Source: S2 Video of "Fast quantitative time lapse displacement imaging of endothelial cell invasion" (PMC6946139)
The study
The authors combine light-sheet microscopy (SPIM) with image registration to follow human umbilical vein endothelial cells (HUVECs) invading a collagen gel, an in vitro model of angiogenesis, and to measure how the surrounding matrix is displaced. Cells are seeded as a dense layer on 1.5 mg/ml collagen type I containing the pro-angiogenic factor S1P and form sprouts overnight before imaging.

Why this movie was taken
It compares two temporal resolutions for filming sprout shape. The same sprout is shown twice, side by side: left at a 5 min interval, right at a 1 min interval. The grey signal is taken to be LifeAct-GFP, which labels F-actin in the cells; the fluorescent beads in the gel are not shown. The acquired volume was about 200 x 200 x 200 µm; the caption does not say whether frames are projections or single planes, and mentions no drug treatment. The printed clock runs from 00:00 to 00:59 (h:min), 60 frames. Scale bar 25 µm.

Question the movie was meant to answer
How does the shape of the sprout change over an hour, and how does the imaging interval affect what can be followed?

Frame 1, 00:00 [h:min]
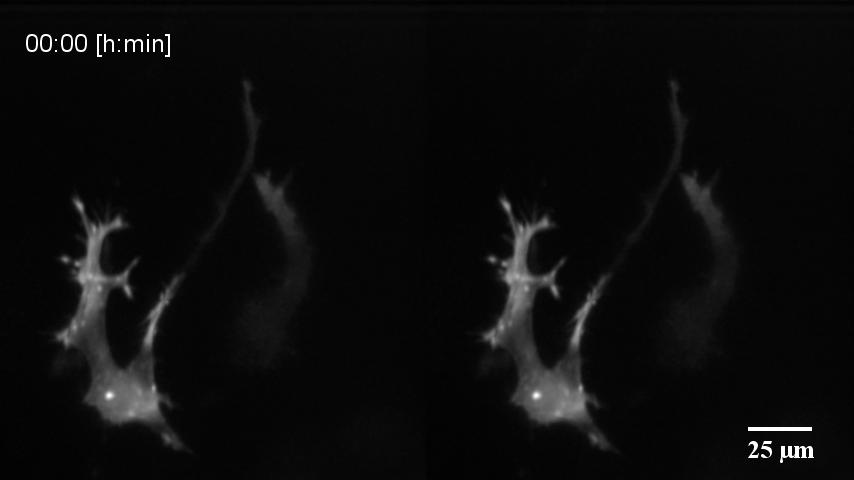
An endothelial cell is invading collagen here, using actin to build protrusions and to pull on the fibres around it. In other work, S1P acts through G-protein-coupled receptors on Rac and Rho. Rac-driven, branched actin and bundled filopodia push the membrane forward, integrins grip collagen, and actomyosin contraction pulls on those grips, so unanchored protrusions collapse and anchored ones can thicken into the sprout. LifeAct-GFP reports F-actin only; adhesions, myosin and matrix displacement are not visible here.

After a night of invasion, the cell is already strongly polarised into two unlike arms rising from a broad body. The thicker arm, about 70 µm long, looks like the exploratory one: it forks at its end, carries a forked side branch and bears fine filopodia, with F-actin concentrated at tips and along edges. The second arm is slender and actin-rich for roughly 40 µm. A far fainter strand continues its line for about 80 µm more; it could be the arm's own long probe, but the abrupt drop in F-actin makes a separate cell at another depth at least as likely. A dimmer neighbour lies beside it, perhaps expressing less LifeAct or lying deeper. The compact bright spot in the body may be an actin or reporter aggregate.

Both panels start from the same state, so the test is which protrusions change within five minutes and would be missed by slower sampling.

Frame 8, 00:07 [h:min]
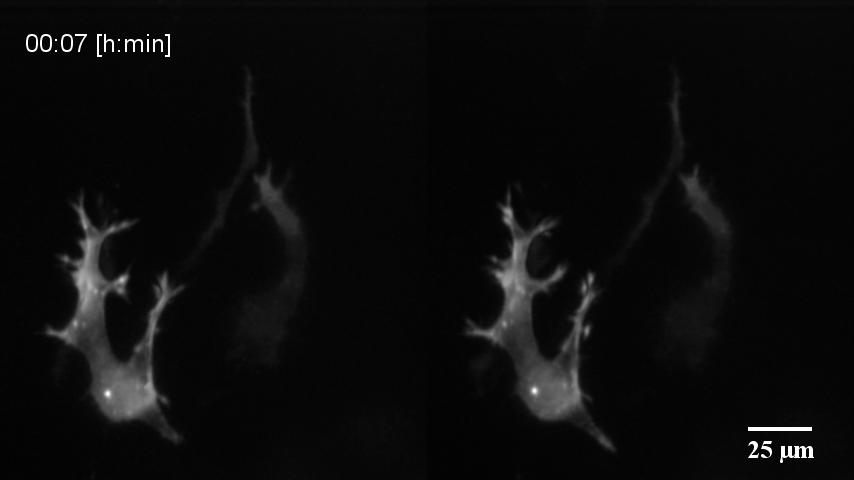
The cell is rebuilding its actin at the tips within minutes while its body and main shaft almost hold their shape, as expected if Rac/Arp2/3-type assembly and retraction run locally on a probably anchored core. The core is not quite fixed: the cleft between the arms moves forward by about 3.5 µm, as if the body were slowly filling it. The second arm changes most: its tapered, actin-rich end flares at about 1 min, is clearly forked by 4 min, and by 7 min has drawn into compact, bright knobs, with small buds along the shaft. On the thicker arm, one tine of the side branch first stretches into a thin spike by 3 min, then the fork collapses into a bright tip at 5–6 min and reopens as a dimmer prong, while a lateral protrusion lower down lengthens by roughly 6 µm. The knobs may be retracting filopodia or small ruffles.

The bright part of the second arm ends in its own fork, so the faint strand beyond it probably belongs to another cell.

The 5 min series still shows the fork and misses its conversion into knobs.

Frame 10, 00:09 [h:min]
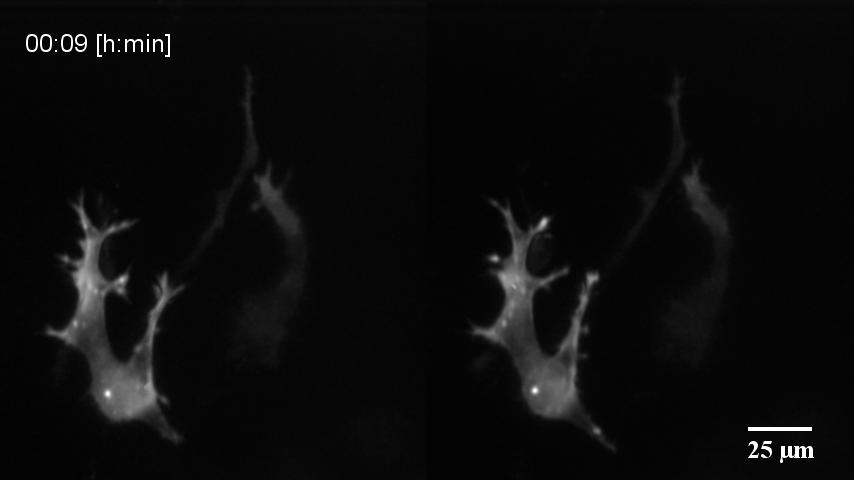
The cell keeps remodelling actin at its ends without moving its arms. The prong of the thicker arm facing the second arm condenses from a frayed tip into one bright knob, while its sister prong loses its thick, bright end and becomes a thin, outward-leaning process. On the outer flank, fine filopodia give way to a bright bead on a short stalk. The side branch slims and straightens at about the same length. These opposite changes over two minutes suggest that each tip is controlled locally, with actin assembling or being compacted at one as it disassembles at another.

The second arm's knobs merge into a blunt, actin-rich cap, but its end barely shifts. Filopodia may be folding back there while the arm itself stays anchored; a small ruffle is also possible. Its lateral bud dims but stays in place, and an actin focus appears near the end of the process on the opposite side of the body.

The 5 min series still displays its 5 min state, so it misses these intermediates.

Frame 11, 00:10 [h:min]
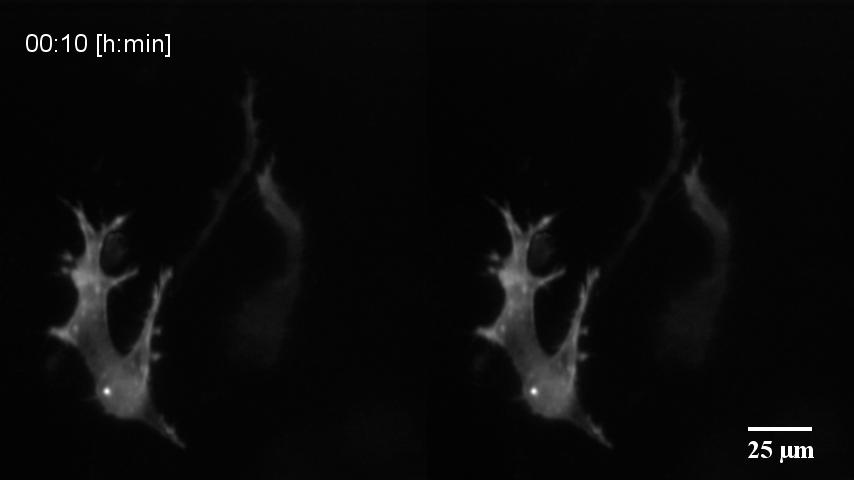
The cell is taking apart or spreading out the actin it had packed into its tips, so the compact knobs last only a few minutes. Within the last minute, the bright knob on the thicker arm's inner prong dims and tapers to a point, the outer-flank bead becomes two faint buds, and the second arm's cap loosens, while small buds remain along its shaft. The focus in the opposite process also gives way to weaker spots. The body's bright spot stays strong, so general signal loss is a poor explanation, although small shifts in depth could contribute. Cofilin-type disassembly, or renewed extension from the knobs, would fit. The lower lateral protrusion shortens slightly, while the arms hold their positions, as anchored shafts should.

The 5 min series now updates and matches the 1 min series. It jumps from a forked second arm to a narrow end, and from a bright, splayed side branch to a thin prong, missing the knobs that formed and dispersed between.

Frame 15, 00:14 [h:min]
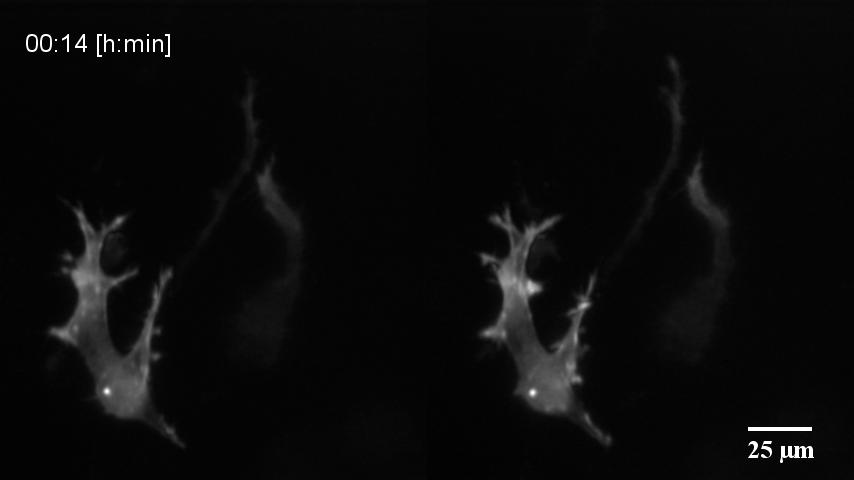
The cell withdraws one branch and builds actin-rich spikes elsewhere, with little movement of its body. The thicker arm's side branch shortens from about 13 to 5 µm, mostly by 12 min, and its stub brightens only at 13–14 min. That order suggests actin is newly assembled at the stub, perhaps as a ruffle, although compaction of folded remnants could contribute. Above it, a thin, faint veil fills the bay between the inner prong and the shaft, strongest at 11–13 min; it is probably a lamella or membrane fold lying at a different depth, so the cell is also spreading sheets that hold little F-actin.

The second arm thins to a fine point that probes about 2 µm forward by 12 min and draws back about 4 µm by 14 min. Short spikes appear about 10 µm behind it from 12 min and condense into a bright cluster by 14 min. The shaft may still be gripping collagen while local Rac- or formin-driven assembly tries new directions. The thicker arm's outer prong and outer-flank protrusion also branch again.

The faint distant strand lengthens by about 8 µm, with a brighter tip, so it is actively exploring; its ownership remains unresolved. The 5 min series still holds its 10 min state and misses the order of these events.

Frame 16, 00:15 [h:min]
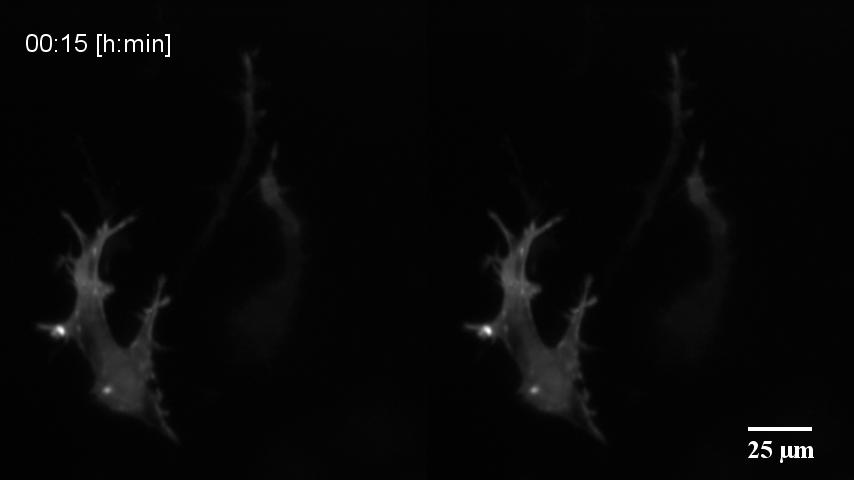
The cell is probably meeting a relaxing agent at this point. The paper's S1 Video follows this same sprout on the same clock; its caption says relaxation was induced after 15 min, and it marks the agent from 16 min, though the caption of this movie does not mention it. The step from 14 to 15 min is nearly four times the usual one-minute change so far. Early drug action is one explanation, but a pause or a small depth shift while the agent was added is another.

The largest change is local. In one lower lateral protrusion of the thicker arm, F-actin rises from about 1.5 to over 5 times the body's level in an intense focus near the former tip, and a thin process extends about 6 µm beyond. Local nucleation, a folded ruffle, drug-induced clumping or a reporter aggregate could each make it. Body, arms and neighbour dim by the same factor, so display contrast has rescaled to the focus and this is not actin loss.

The outer prong resolves from a fork into one slender process, and the second arm's spike cluster opens into a distinct side branch, which supports the cluster having been a site of branch formation. A faint process about 30 µm long now stands ahead of the thicker arm, where only broken wisps showed before; that is fast for growth, so it may partly have come into view.

The 5 min series catches the focus but misses the second arm's compact cluster.

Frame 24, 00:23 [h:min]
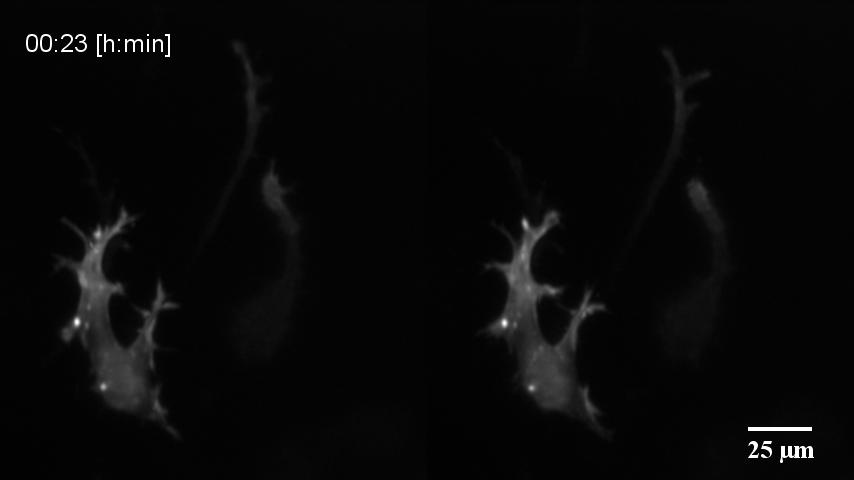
The cell goes on moving actin between protrusions after the relaxing agent marked in the companion S1 Video, so the agent has not stopped actin turnover within minutes. The bright focus travels about 7 µm toward the shaft by 19 min, nearly 2 µm per minute, then stalls at its edge as the process beyond it shrinks to a stub. This weakens the idea of a nucleation site feeding an extension. The focus was more likely a compact actin mass drawn in with retracting membrane, by retrograde flow or by recoil of a protrusion losing its grip; myosin pulling is less certain in a relaxed cell.

The two arms also become linked. A bud on the second arm lengthens from 19 min, and from 21 min a thin strand spans the 11 µm gap to the thicker arm's side branch, which has itself regrown by about 8 µm. The strand may be a filopodium touching the other arm, or crossing it at a different depth.

The inner prong broadens to a blunt, actin-rich tip while the outer prong fades. The second arm's end becomes a Y: its terminal spike shortens about 5 µm as its lateral branch lengthens. The neighbour becomes blunt after 20 min, whereas the long faint strand sprouts a side branch of about 10 µm. These opposite responses under one treatment favour local control. The 5 min series, still at 20 min, misses the completed link.

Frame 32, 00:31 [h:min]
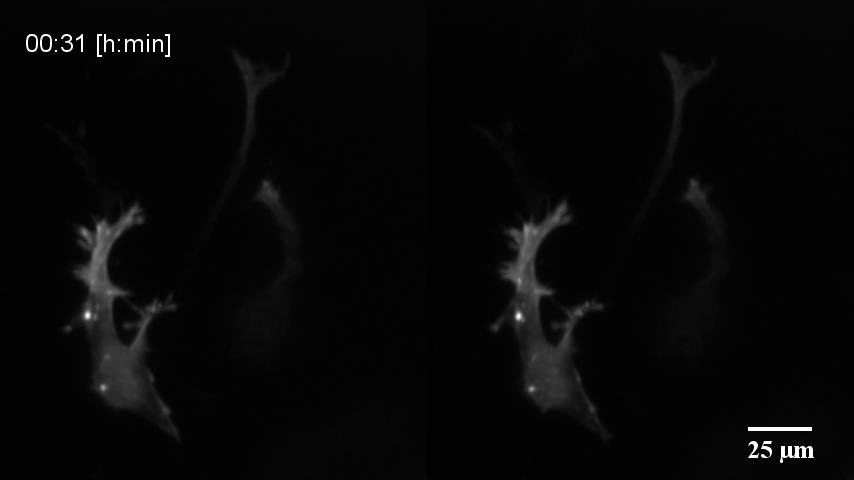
The cell shifts its protrusive actin among its branches, keeping some directions and dropping others. On the second arm, the terminal spike shrinks away while the lateral branch persists and branches, so the Y has resolved into a turn. The thin link between the two arms lasts until 30 min and fades at 31 min, and below it a new bud grows toward the thicker arm from 26 min and gains a knobbed end. A link lasting about ten minutes fits a held filopodium better than a passing overlap, though it never thickens.

The thicker arm's inner prong rounds up at 26 min, then splits and advances about 6 µm. Its outer prong withdraws and becomes short, actin-dense spikes that peak in brightness at 28–29 min and then spread out. Their speed suggests local assembly and ruffling, with compaction possible; the relaxing agent could favour either, depending on whether it acts on myosin or on actin itself.

The bright focus moves another 6 µm or so onto the shaft, at about half its earlier speed, leaving a thin, knob-ended stalk whose tip may be held by collagen. The opposite process smooths into a taper.

The neighbour's blunt tip becomes spiky again, and the long strand's end opens into a broad fork. The 5 min series, now at 30 min, captures these outcomes but misses the peak of the actin burst.

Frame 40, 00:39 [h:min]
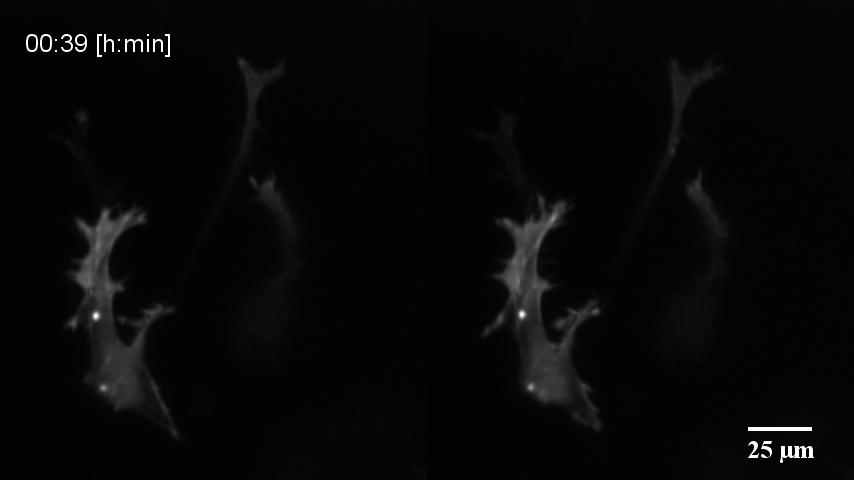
The cell now gives ground at its opposite process while its front widens. That process holds its long taper until about 36 min, then its edge frays and its tip withdraws by about 5 µm, mostly in the last two minutes. Loss of a collagen grip is a likely cause. With a relaxing agent present since about 15 min, elastic recoil, depolymerisation or ruffling may matter more than fresh myosin pulling.

On the thicker arm, the outer prong regrows from its dense spikes by 34 min and the end fills into a spiky crown, so actin assembly clearly continues; Rac-driven assembly would fit. The flank broadens into a sheet near 35–36 min, then narrows to spikes. The thin link between the arms is gone by about 33 min. The second arm's bud lengthens, gains an actin-rich knob at 36 min and is drawn back.

The knob-ended stalk is probably not held by collagen at its tip, because it tapers and extends about 5 µm. Meanwhile the bright focus shifts only about 2 µm and hovers on the shaft, so the two are uncoupled. The faint process ahead of the crown gains a broad new end.

The 5 min series, held at 35 min, misses the withdrawal and the knob.

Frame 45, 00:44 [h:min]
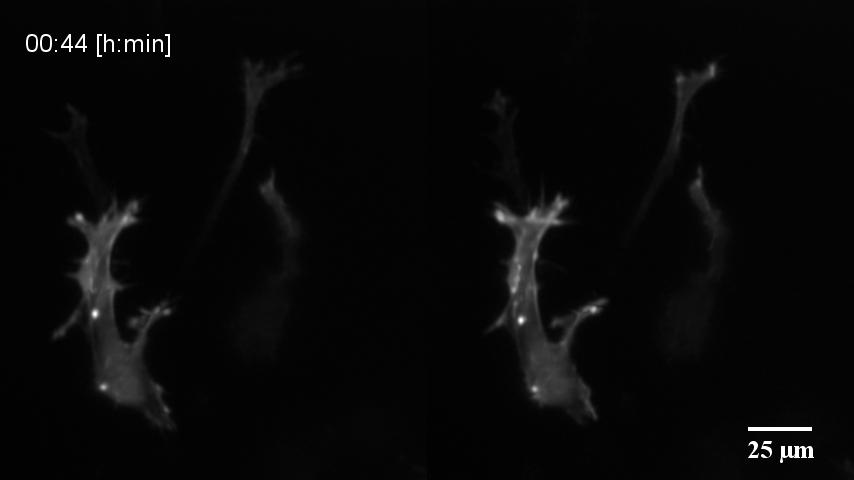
The cell gathers F-actin into a straight band across part of its front while trimming its flanks. A bright knob on the inner side of the thicker arm's crown at 41 min becomes a transverse spike by 42 min. By 43 min this is a line of roughly 18 µm, from the middle of the crown past its inner edge, and at 44 min the overhanging part is already weaker. A ruffle or fold seen edge-on, or a bundle aligned with an unseen collagen fibre, would fit; a bundle held by myosin tension is less likely after a relaxing agent. The outer prong gains a dense tip in line with the band. Behind them, the outer flank draws in and leaves actin-rich puncta along its edge from 42 min, probably retraction remnants, adhesion-linked actin or small clumps.

The bright focus slips 2–3 µm toward the body. The lower stalk shortens, and the opposite process retreats about 4 µm further, its tip splitting into two short ends. A dim process ahead of the thicker arm, its ownership unclear, advances roughly 8 µm.

The 5 min series, held at 40 min, misses the band forming.

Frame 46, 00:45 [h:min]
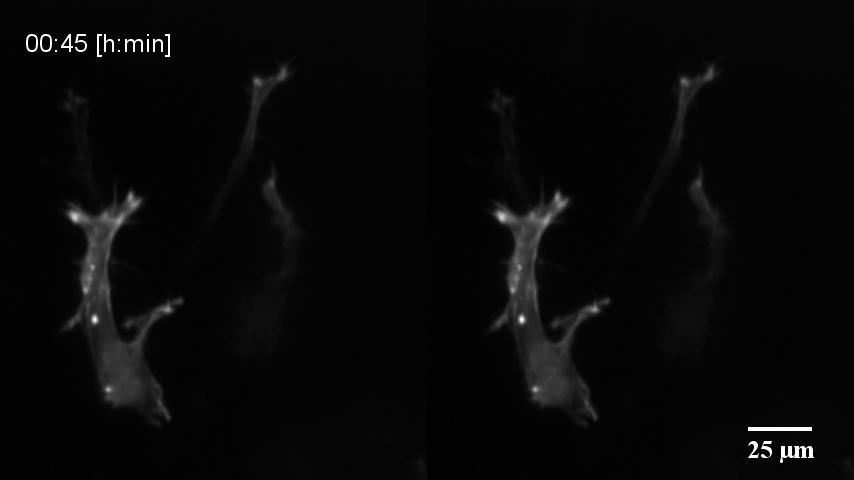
The cell loses the overhanging part of its front's actin band within a minute. At 44 min a straight line of F-actin ran for about 18 µm from the middle of the thicker arm's crown past its inner edge. Now the part beyond the inner prong has fallen to less than half its strength and only a faint spike remains, while actin within the crown itself dims little and both prongs stay actin-rich and hold their positions. As a distinct line it existed for only about 3 min. A transient ruffle or fold seen edge-on now looks more likely than a stable bundle on a collagen fibre, though release of tension or a small shift in depth remains possible. The puncta along the drawn-in flank and the bright focus on the shaft persist, so actin loss is local.

The 5 min series now matches the 1 min series. It records the net outcome since 40 min: shaft spikes lost, flank puncta present, the long strand's fan reduced to knobbed tips, and the dim process advanced with its side fork gone. It never shows the transverse line, whose whole life fell between its samples.

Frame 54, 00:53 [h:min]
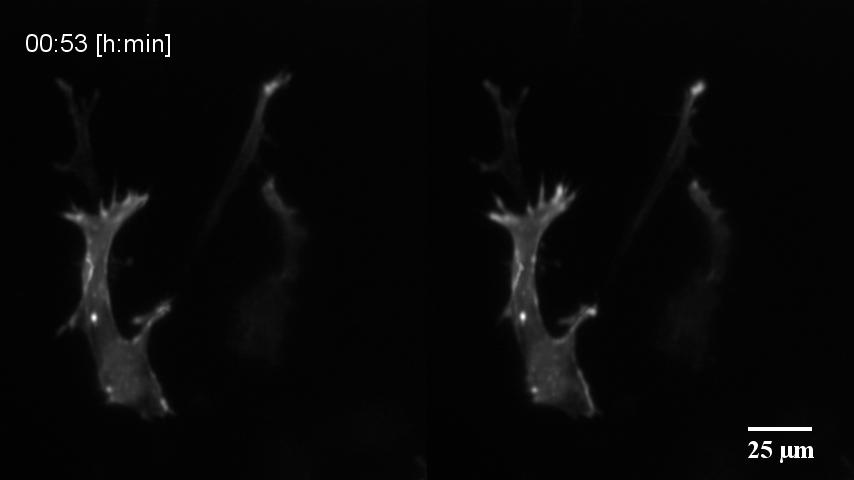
The cell rebuilds its front as a row of actin-rich spikes while pulling in its second arm. The thicker arm's inner prong first fills into a blunt sheet at 46–48 min; spikes line its edge by 49–50 min, then lengthen and brighten by 53 min. In other cells, filopodia can form as branched actin in a sheet is bundled by formins and fascin, and this order fits, though partial retraction of the sheet between anchored points would look similar. Growing spikes show that the relaxing agent has not abolished actin assembly, yet the cell's minute-to-minute change is now roughly 40% lower than before it was added.

The flanks keep clearing: the lower lateral stalk shrinks by about 8 µm to a stub, mostly at 52–53 min, and the second arm shortens by about 5 µm, mostly by 48 min, its tip later brightening. The long strand gathers its two knobbed tips into one compact, actin-dense end as its forward process withdraws by about 7 µm. The dim process ahead, by contrast, advances again, forks and gains a side branch.

The flank puncta give way to a wavy actin ridge by 50 min, so a cortical fold or cable is now likelier than retraction remnants, and small actin dots become more numerous over the body. The 5 min series, held at 50 min, misses the sheet stage and the long strand's final compaction.

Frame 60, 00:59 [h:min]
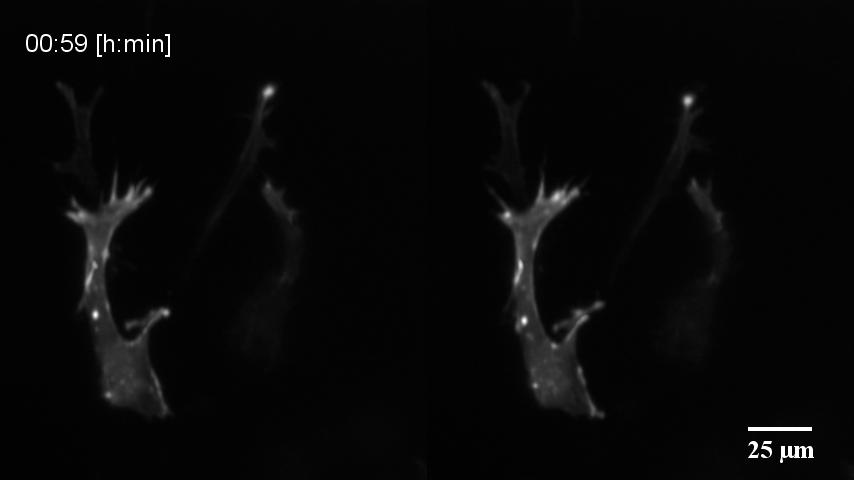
The cell ends the hour still redistributing actin among its tips, more slowly than at the start, while its body and main shafts hold. The second arm's actin-rich knob persists to about 56 min, then disperses as a thin process grows roughly 4 µm beyond it by 59 min. As at 10 min, a knob gives way to a taper, so knobs are probably transient states rather than committed retraction, perhaps actin stores reused for growth.

At the front, spikes become unequal: one on the inner prong lengthens and thins, while the outer prong's splayed spikes reduce to a dense focus bearing a single long spike. Formin-driven elongation could explain this, with the others folding back, and it would mean filament assembly survives the relaxing agent. Actin also gathers along the shaft. The flank ridge straightens into a bright bar by 56–57 min, then shortens, and on the opposite edge a bead slides about 5 µm toward the crown. A fold or cable would fit the bar, but clumping as the cell relaxes is as likely as contraction.

The long strand withdraws steadily by about 6 µm with a rounded, actin-dense tip, consistent with lost anchorage. The 5 min series, held at 55 min, records the stable arms but misses the knob's conversion.

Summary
An endothelial cell in collagen keeps rebuilding short-lived actin protrusions, and from about 15 min it does so under a relaxing agent. The paper's S1 Video shows this same sprout on the same clock, with relaxation induced after 15 min; the agent is not named there. In other sprout work, ROCK inhibition and cytochalasin D both collapse sprouts (PMC11711618). Only the first 14 min are therefore clearly untreated invasion: knobs form and disperse on the second arm (7–10 min), a side branch withdraws and a faint veil spreads (10–14 min).

Around 15 min the change is abrupt, partly perhaps from handling: an actin focus appears in a lateral protrusion and later travels onto the shaft. A thin link joins the two arms (21–30 min), the second arm turns into its lateral branch (by 31 min), and the thicker arm's end widens into a crown (from 34 min), carries a short transverse band (42–44 min) and grows spikes (49–59 min). Most flank branches disappear, the second arm shortens, and the rear process withdraws about 14 µm, mostly after 37 min. The cleft between the arms moves forward about 11 µm, most of it by 15 min. Minute-to-minute change is about 40% lower in the last 15 min than at first. Loss of tension can explain much of the late trimming, so it should not be read as normal polarisation.

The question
Partly answered, for one sprout that was being relaxed for most of the hour. Both intervals show the lasting changes: a spiky crown, a shorter second arm, lost flank branches and a withdrawn rear (compare 00:00, 00:23, 00:44 and 00:59). Only 1 min sampling shows the order of tip events: knobs at 7–9 min, the actin burst at 28–29 min, the band at 42–44 min and the sheet preceding spikes at 46–50 min. The 00:44 frame is the best single comparison. Even 1 min is coarse: the focus appeared (14–15 min) and the band broke up (44–45 min) between consecutive frames, and in the paper's S8 Video a tip condenses into a bright knob that a 4 s series shows before the 1 min series does. Matrix displacement, the light cost of faster imaging and variation between cells are not tested here.

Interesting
1. *A travelling actin focus.* It moved about 14 µm onto the shaft in two bouts (15–19 and 23–33 min), then hovered within about 3 µm. It may be compacted membrane and actin, a drug-induced clump, or a reporter aggregate or vesicle. Movement: fairly sure; identity: low confidence. Test with a membrane dye, a second actin label and an untreated or vehicle control.

2. *Actin still grows in a relaxing cell.* Spikes lengthen at 49–59 min, and knobs become tapers both before the agent (10 min) and after it (59 min). In S1 the shape has almost stopped changing by about 2.5 h, so the arrest is slow. Moderate confidence; depth shifts could contribute. Test by tracking tips in 3D with Arp2/3, formin or ROCK inhibitors given separately.

3. *Opposite fates of nearby processes.* A dim process ahead of the crown, visible from 15 min, advanced about 20 µm, mostly between 30 and 50 min, while the long strand grew and then withdrew with a dense tip. Under one treatment, this suggests local grip decides persistence. Low confidence, because ownership and depth are unknown. Test with mosaic labelling, an adhesion marker, bead displacement and laser cutting.

